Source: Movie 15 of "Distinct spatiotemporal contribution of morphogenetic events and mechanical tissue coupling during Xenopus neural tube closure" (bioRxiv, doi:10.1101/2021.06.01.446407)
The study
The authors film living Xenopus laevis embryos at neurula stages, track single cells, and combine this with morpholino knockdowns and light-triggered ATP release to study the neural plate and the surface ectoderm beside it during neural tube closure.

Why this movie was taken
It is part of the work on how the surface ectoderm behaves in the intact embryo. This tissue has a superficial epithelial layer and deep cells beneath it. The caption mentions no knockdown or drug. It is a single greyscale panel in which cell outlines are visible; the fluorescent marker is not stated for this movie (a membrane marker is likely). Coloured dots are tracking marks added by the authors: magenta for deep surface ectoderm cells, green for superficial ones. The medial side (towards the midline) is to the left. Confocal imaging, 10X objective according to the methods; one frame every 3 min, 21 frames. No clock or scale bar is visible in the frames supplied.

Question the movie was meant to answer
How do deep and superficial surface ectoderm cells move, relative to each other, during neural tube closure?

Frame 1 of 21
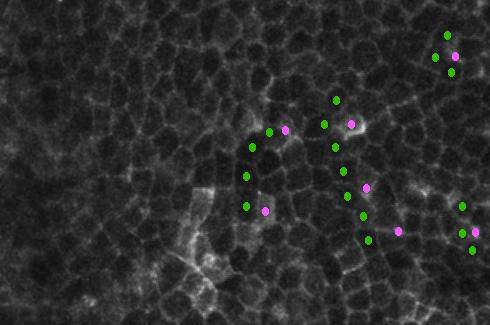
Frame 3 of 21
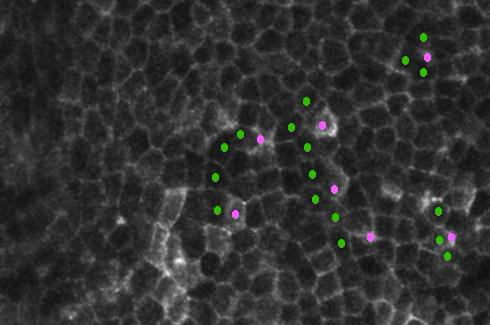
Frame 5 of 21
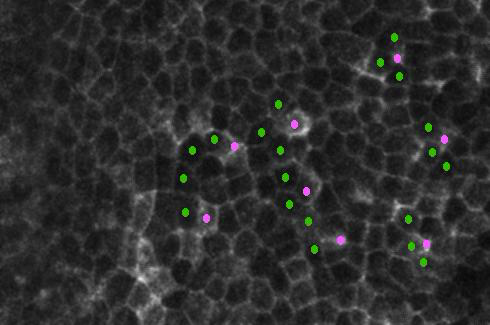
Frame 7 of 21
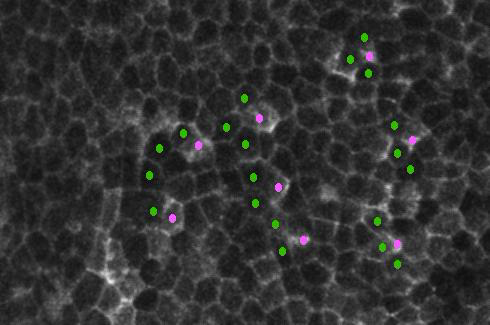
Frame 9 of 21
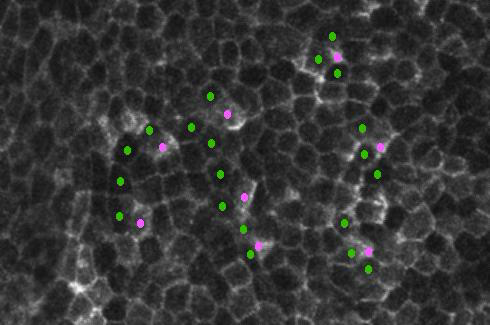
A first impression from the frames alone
Superficial neighbours separate strongly where a deep-cell profile enlarges between them, and least where it stays small. Frames: in the mid-field row, the two superficial pairs beside the wedged and elongating deep cells go from about one cell diameter apart to roughly one and a half by frame 19. In the lateral group that advances least, the pair flanking the deep cell separates by more than half, and in the middle lateral group the pair beside the enlarging deep profile separates by roughly 40%. In the lateral group that advances fastest, the deep cell stays a small star-shaped profile and its companions spread only about a fifth. One mid-field pair with no deep cell clearly between it also spreads strongly, so the match is imperfect. Inference: deep cells pushing up may wedge superficial cells apart and contribute to spreading along the midline axis. The reverse is also possible, with stretching opening room that exposes deep cells. Radial intercalation in this epidermis during neurulation is established; its link to this local strain is not shown here.

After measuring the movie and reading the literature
Skin-cell spreading does not track emerging deep cells
In one frog embryo closing its neural tube, surface skin cells move apart along the head-tail axis, but among eight deep cells we found no sign that neighbours separate more where a deep cell enlarges, so tissue-wide stretch with local variation is the likelier reading.

The superficial skin of the frog neurula stretches as it is drawn towards the closing neural tube, with deep cells beneath that sometimes show between surface cells. The first reader proposed that surface neighbours separate most where a deep cell enlarges. The tests that would settle cause, 3D stacks and blocking intercalation, cannot be run here. The correlation can be tested, and it came out against the claim.

The distances are right. From the authors' dots, two mid-field pairs separate by 63% and 59%, the lowest lateral pair by 69%, the middle lateral pair by 35% and the top pair by 20%, with 1-2 px scatter. Bright profiles rise in four of eight tracked deep cells; a fifth rises and then fades.

The match is absent. Across eight deep cells, spreading and profile growth are unrelated whether growth is taken at the end (rho -0.12) or the peak (-0.07), and after subtracting regional stretch. Eight cells cannot exclude a moderate link. The lower-mid cell grows from a thin line to a tall wedge beside a pair separating by only 23%; a pair with no deep cell between separates by 44%.

In the whole segmented field, 137 head-tail pairs have a median stretch of about 25% in 18 frames, and 59 pairs with no bright profile have the same median. Ten clean pairs were inspected and several visibly spread.

Some results favour the claim. Nine of 14 author pairs stretch more than surrounding cells predict, one by a negligible amount; the average difference is not significant. Eighteen segmented pairs near deep dots stretch more than distant ones, even after position adjustment. But the dots had been painted out there, and the one checkable pair disagreed with the authors' dots. Regional stretch also fails to predict individual pairs, so much local variation is unexplained.

What is seen is sheet-wide stretch and changing bright profiles. That stretch, not wedging, sets the spacing is my inference, at about 60%. Order in time gives no clear answer, and focus could alter profile size.

The source reports growing surface-cell area, not this local link. Pushing and pulling between inserting cells and neighbours is already known in this skin. Opening across the axis is a weak lead that position adjustment removes. No other opened movie could test it.

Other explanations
1. Deep cells wedge neighbours apart head-to-tail: about 15%. For: 8-10, 10-13, 14-16; near-dot excess. Against: eight-cell test, lower-mid cell, pairs 7-8 and 3-4. Decisive tests (3D, blocking intercalation) cannot be run.
2. Stretch exposes deep cells: about 10%. For: pair 10-13 and 14-16 stretch throughout while profiles grow. Against: same eight-cell test; pair 3-4 stretches without net exposure. Which comes first: detrended lag correlations from -0.15 to 0.12 at lags -3 to +3 frames, with no clear peak (119-152 overlapping windows), so order is unresolved. Early and late slopes are inconsistent (17-18: -0.006 then 0.022).
3. Focus or projection sets apparent profile size: about 15%. For: 4 of 8 profiles fall, one from 446 to 45 bright px. Against: the lower-mid profile sharpens while its neighbours stay in view. No z data, so untested.

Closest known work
Nearest: PMC9340557, the published source (opened, passages): same movie and tissue-wide stretch; no local strain beside deep cells.
PMC9616887 (opened, passages): inserting multiciliated cells pull vertices, remodel neighbours' junctions and push neighbours aside in Xenopus skin; no head-tail strain of the neurula sheet in what I read.
PMC12274442 (opened, passages): insertion starts at about stage 18 and depends on apical pushing forces; different question.
PMC8270640 (opened, passages): cells push first, then neighbours and embryo elongation pull them open; later stages. It cites Sedzinski 2016, searched for, not found.
PMC4865533 (not opened): radial intercalation in gastrula.
What is left as new: nothing established; only the weak side-to-side lead below.

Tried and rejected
Dense optical flow: about 1 px error per frame but up to about 6 px cumulative against 25 px spacing, too noisy. Segmentation beside dots: not validated. Frame duplication: none seen (differences 15-25). Two deep tracks broke and were joined from dot fragments. Timing by lag: no clear result.

